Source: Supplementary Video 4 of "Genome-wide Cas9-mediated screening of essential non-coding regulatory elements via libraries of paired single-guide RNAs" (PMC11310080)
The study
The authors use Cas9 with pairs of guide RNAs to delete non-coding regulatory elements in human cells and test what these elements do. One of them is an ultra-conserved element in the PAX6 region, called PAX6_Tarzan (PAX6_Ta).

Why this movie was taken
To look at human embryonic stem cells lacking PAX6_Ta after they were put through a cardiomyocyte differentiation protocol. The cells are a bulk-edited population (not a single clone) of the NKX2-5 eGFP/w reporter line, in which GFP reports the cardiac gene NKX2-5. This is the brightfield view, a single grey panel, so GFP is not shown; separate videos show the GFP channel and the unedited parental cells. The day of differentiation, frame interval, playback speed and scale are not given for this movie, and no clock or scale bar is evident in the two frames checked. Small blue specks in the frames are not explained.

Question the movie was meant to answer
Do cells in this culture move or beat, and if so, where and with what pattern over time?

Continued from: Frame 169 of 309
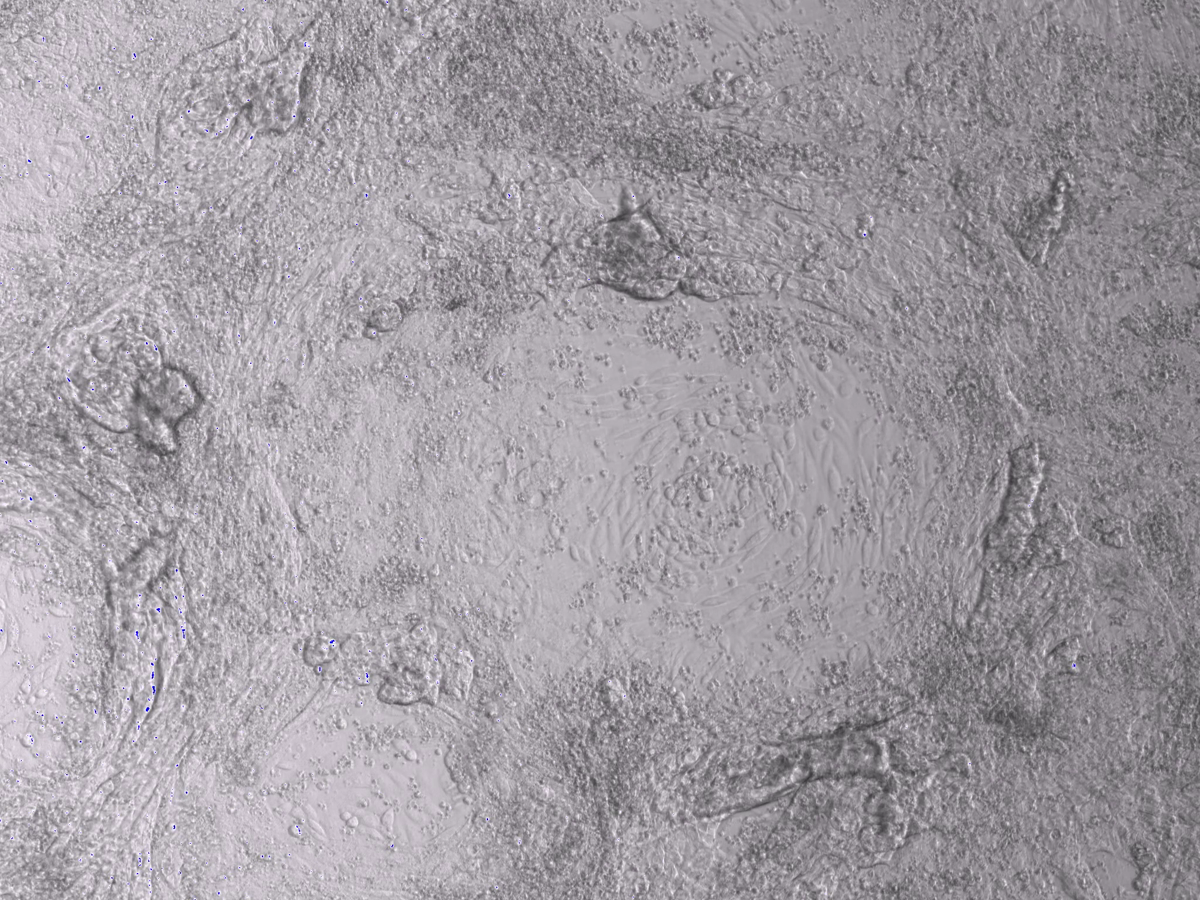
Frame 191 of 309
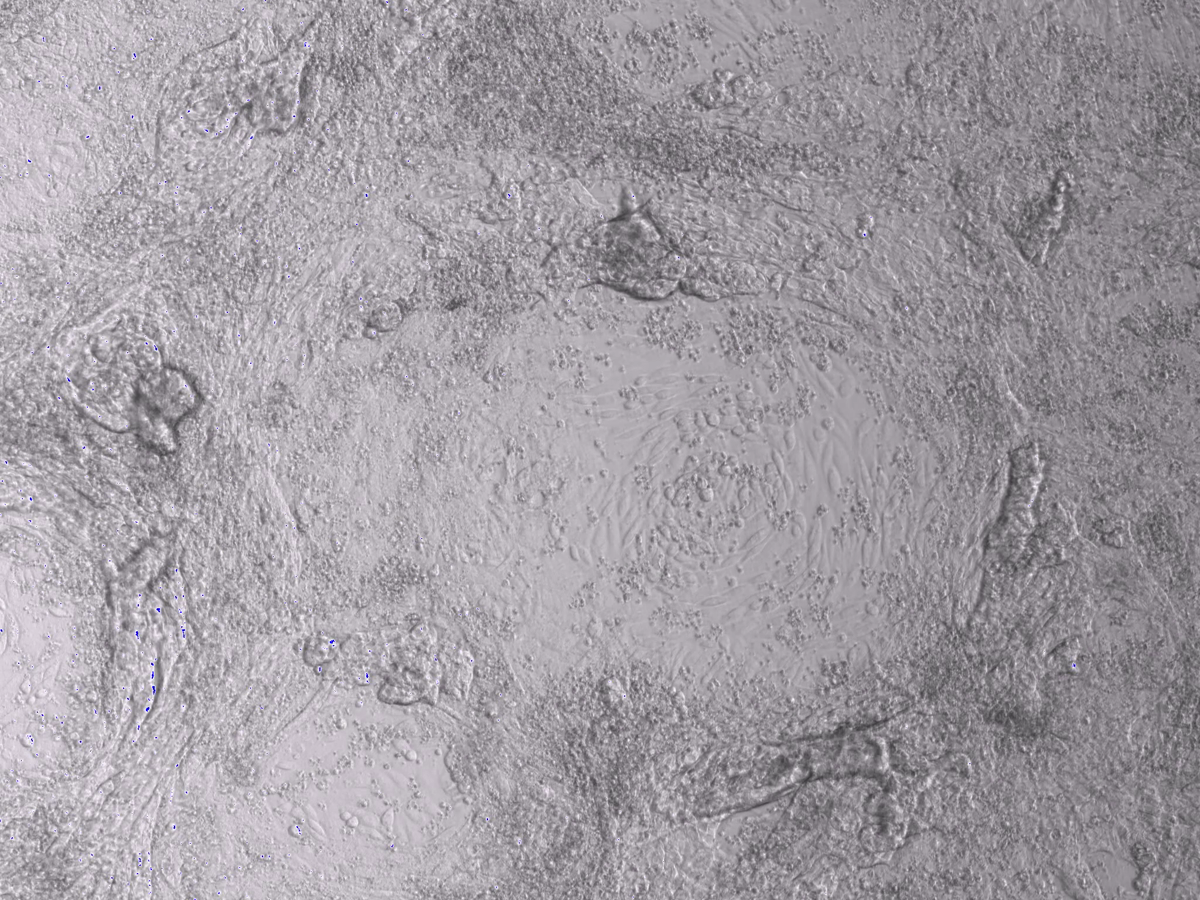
The culture stays mechanically quiet for another 22 frames. The elongated clump beside the clearing, the tapered sheet of cells at its lower end and the branched aggregate below keep their lengths and spacing in every frame, and the paired and peaked clumps elsewhere hold still too. Cardiomyocytes shortening in the elongated clump should have pulled on that tapered sheet, which appears anchored in the surrounding layer, but its tip does not shift.

Because no frame in the stretch shows a pull, a regular beat hiding in its relaxed phase is not a workable explanation; only very weak or very rare twitches remain. The clumps also show no net creep, which fits balanced tension, probably from non-muscle actomyosin and matrix, around cardiac-lineage cells at rest.

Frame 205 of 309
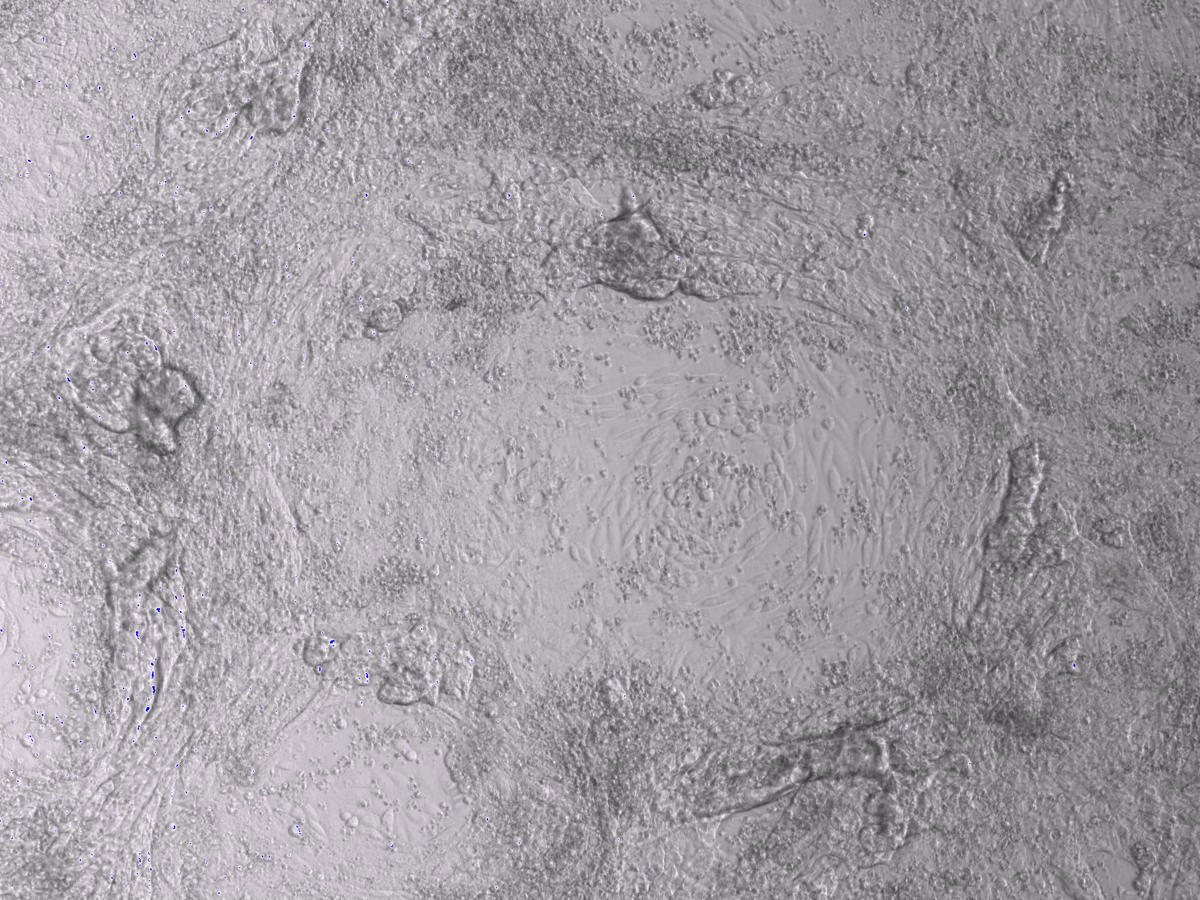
The culture stays mechanically quiet for another 14 frames. The elongated clump beside the clearing, the pale strand above it and the branched aggregate below keep their lengths and spacing in every frame, and the spindle-shaped cells between clump and clearing keep their alignment. Cardiomyocytes shortening in the clump should have pulled on the strand and these cells together, and neither is displaced. The paired and peaked clumps across the clearing are equally still.

The culture has now passed the length of three parental beat cycles, if the frame rates are similar, without one contraction. Twitches too weak to move the tissue could still occur, but strong or frequent beating of the clumps' NKX2-5 reporter-positive cells is not taking place.

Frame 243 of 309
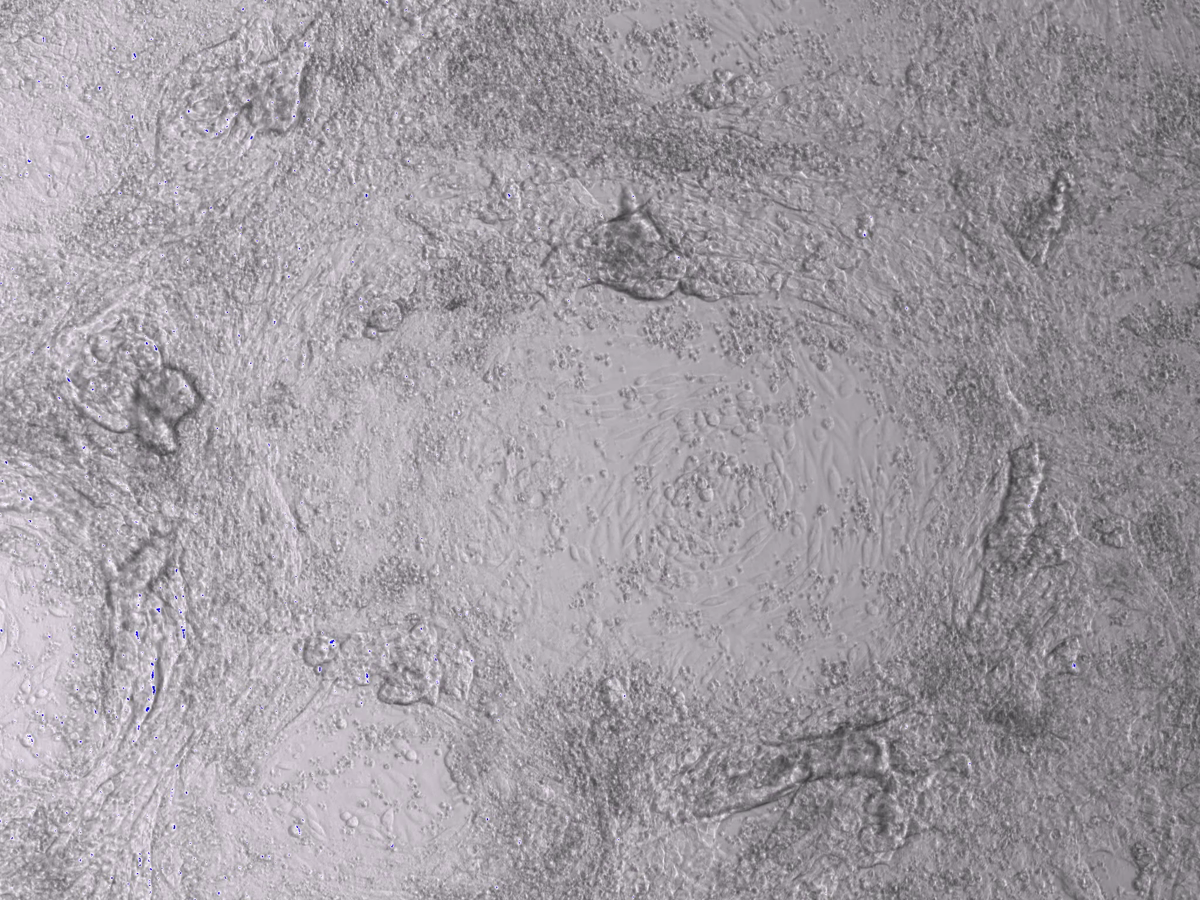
The culture stays mechanically quiet for another 38 frames. The fibrous bundle below the paired clumps keeps its width and bend, the lobed aggregate at the edge of the lower clearing keeps its outline, and the straight strands fanning from that aggregate toward the base of the bundle stay equally taut. Cardiomyocytes shortening at either end should have shifted these strands, and the elongated, branched and peaked clumps elsewhere are just as still.

Every frame of the stretch is quiet, so it argues against both brief contractions and a slow shift in tension, and no rhythm can have hidden between the frames compared. The unchanged geometry still fits balanced tension, probably from non-muscle actomyosin and matrix, and leaves open why the NKX2-5 reporter-positive cells at both ends do not contract visibly.

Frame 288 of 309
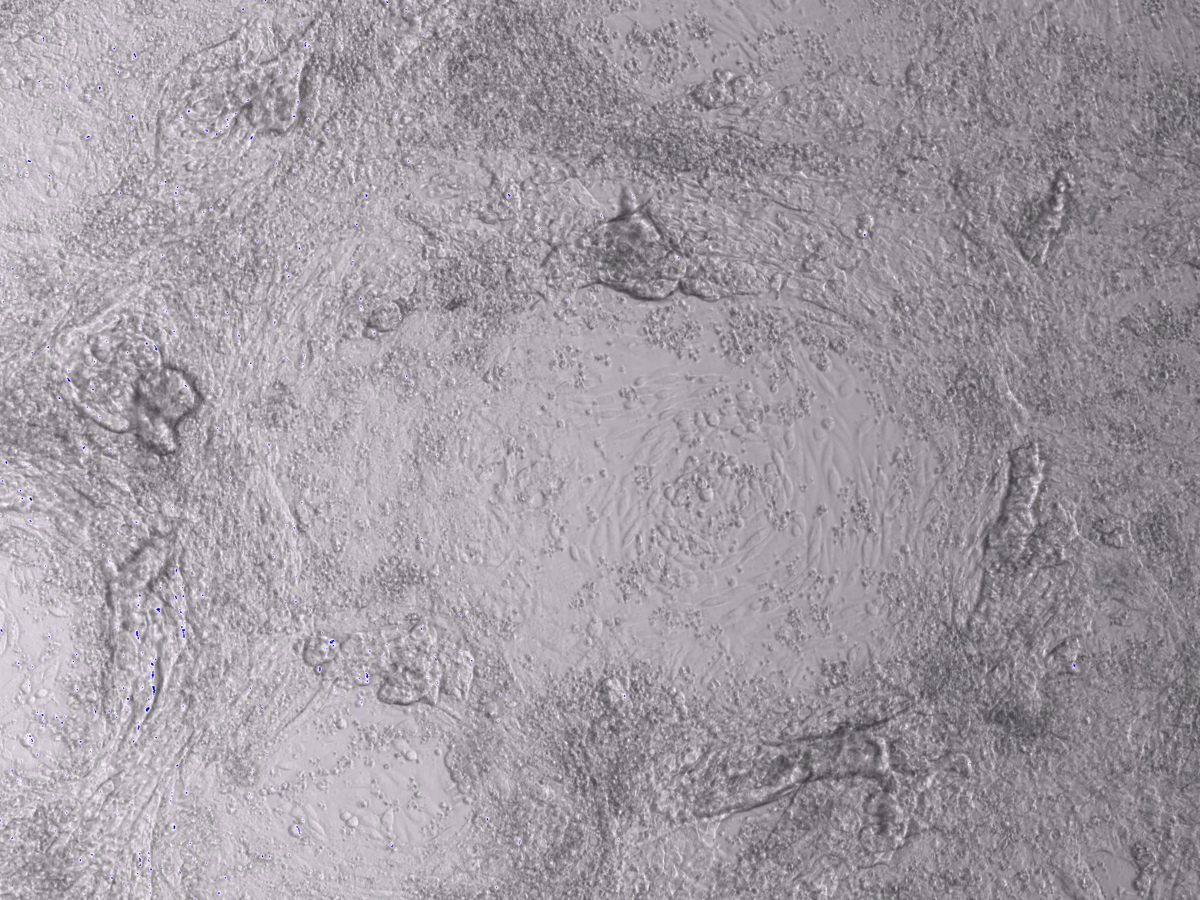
The culture stays mechanically quiet for another 45 frames, with no sign of a contracting patch. The fibrous bundle below the paired clumps keeps its width and bend, and the lobed aggregate and the strands fanning from it hold the same shape and tension in every frame. The round bodies scattered over the lower clearing keep their overall arrangement, although cardiomyocytes shortening in the adjoining tissue would be expected to shift many of them together. A few tiny bodies there have nudged slightly and separately since the start, with no rhythm, as loose debris does.

The stillness continues to fit balanced tension, probably from non-muscle actomyosin and matrix. In the adjoining aggregate, which carries the NKX2-5 reporter, it points to a step after the onset of that gene, such as sarcomere assembly, excitation or pacemaking, without showing which.

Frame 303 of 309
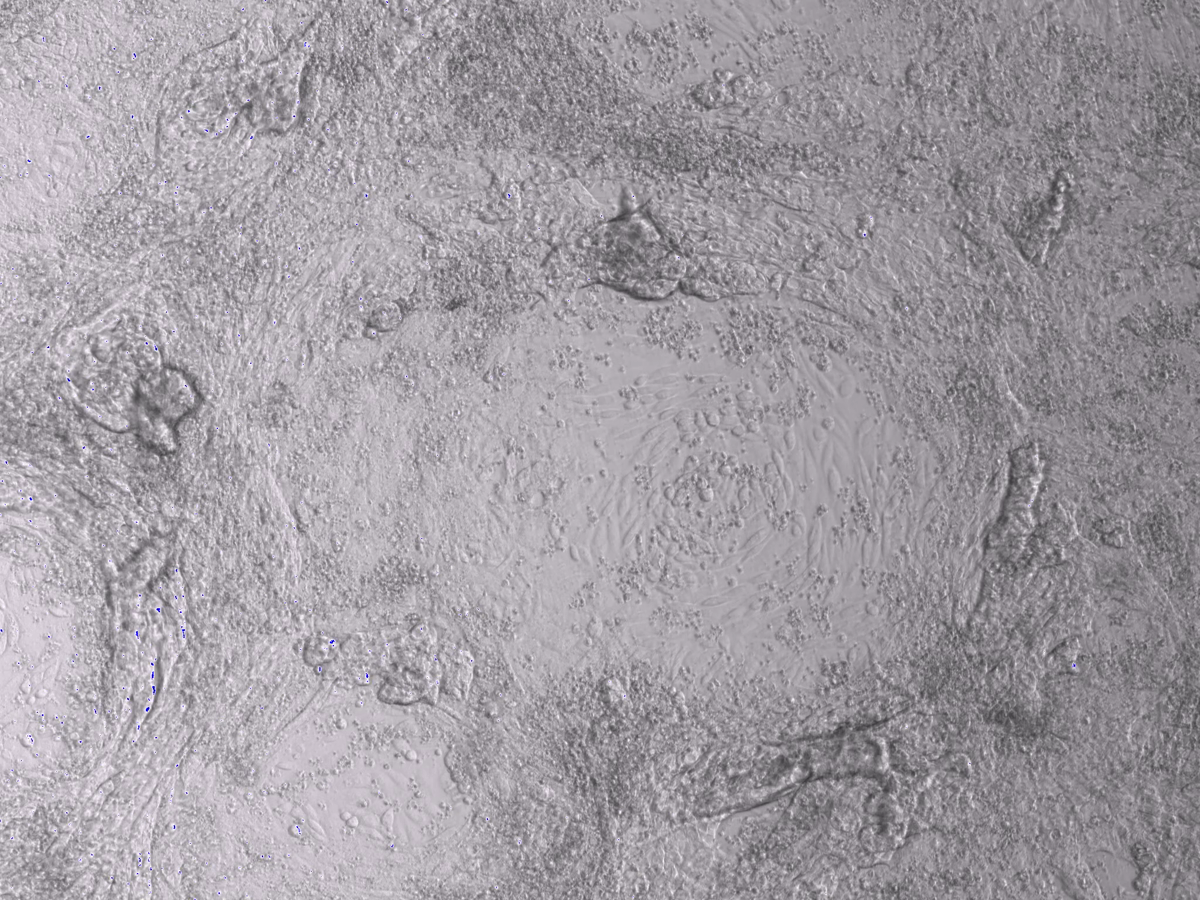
The culture stays mechanically quiet for another 15 frames, so nearly the whole movie has now passed without a visible beat. The fibrous bundle below the paired clumps keeps its bend, the lobed aggregate keeps its outline, and the strands between them neither tighten nor slacken in any frame; the peaked, elongated and branched clumps are equally still. The only steady motion is at the scale of single particles: the bright granule in the central swirl has gone on creeping, by a fraction of a round body's width since the start.

Across the movie, the simplest reading is that no visible contraction occurs in this field, and that non-muscle actomyosin and matrix probably hold the tissue in steady tension. Because the clumps carry the NKX2-5 reporter in the separate GFP recording, entry into the cardiac programme has not failed everywhere; in these clumps the block probably lies later, in sarcomere assembly, excitation or pacemaking, or the cells are simply quiescent. The unedited parental culture beats rhythmically, so losing PAX6_Ta may be responsible, but one field of each cannot prove it.

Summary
These PAX6_Ta-deleted human embryonic stem cells, after a cardiac protocol, form a mixed, multilayered culture. Aligned spindle-shaped cells, probably mesenchymal stroma, swirl within a thin central clearing, while thicker tissue around it carries compact clumps, fibrous bundles and strands. Small round bodies, probably dead or detached cells, lie on top. The paper's GFP recording of this same field shows the NKX2-5 reporter in the clumps, about an eighth of the field, and at background in the swirling cells.

In beating cardiomyocytes generally, action potentials trigger calcium release, sarcomeres shorten and gap junctions spread excitation, so attached tissue is pulled and recoils. No such pull or recoil occurs in any of the 309 frames. The paired, peaked, upright, elongated, branched and lobed clumps keep their shapes and spacing, and strands neither tighten nor slacken. Only isolated particles creep, without rhythm. Cells did not visibly migrate, which suggests a short recording, although its duration is unknown.

Steady tension from non-muscle actomyosin and matrix probably holds this architecture, though tension was not measured. Cardiac commitment did begin in the clumps, so their stillness more likely means immature or missing sarcomeres, absent excitation or pacemaking, or quiescence.

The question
Nothing in this field beats, so there is no location or rhythm to describe. Compared frame by frame, no clump shifts measurably from start to end. The paper's unedited parental culture is a good positive control: its broad NKX2-5-positive sheet contracts rhythmically, repeating about every 68 frames, and no eight-frame stretch of it is still, with motion more than twenty times larger than anything here. If the frame rates match, which is not stated, this movie spans about four and a half such cycles. It therefore argues clearly against parental-style beating, and leaves only very weak, very rare or much slower twitches. The contrast fits a contractile defect after PAX6_Ta loss, but it is one field of each, at unknown days of differentiation, and from a bulk-edited population.

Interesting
First, the clumps have the NKX2-5 reporter on yet do not move. In another NKX2-5 reporter line, beating starts at about the day the reporter appears (PMC10845658), but mesenchymal progenitors from human embryonic stem cells can express NKX2-5 without becoming contractile (PMC3546995), and some stem-cell-derived cardiomyocytes are quiescent (PMC8699770). The uncoupling is clear in this field; its cause is a guess. Staining for cardiac troponin and alpha-actinin, calcium imaging and electrical pacing would separate missing sarcomeres from missing excitation or pacemaking.

Second, cardiac-lineage cells sit in separate islands ringed by reporter-negative tissue, whereas the parental reporter covers a continuous sheet. Fewer committed cells, poor survival or sorting into clumps could each produce islands, and isolation might also deprive them of a pacemaker. The difference in pattern is clear, though exposures may differ. Counting reporter-positive cells by flow cytometry over several differentiations, and following the islands as they form, would test these explanations.

Third, spindle-shaped cells curve around a common centre in the clearing, where rounder cells gather. Spindle-shaped cells in confined cultures align along boundaries and form orientation defects (PMC8767198), so the ring of thick tissue may set this pattern. The swirl is clear, the cause uncertain; longer imaging, stromal-marker staining and myosin inhibition would test it.

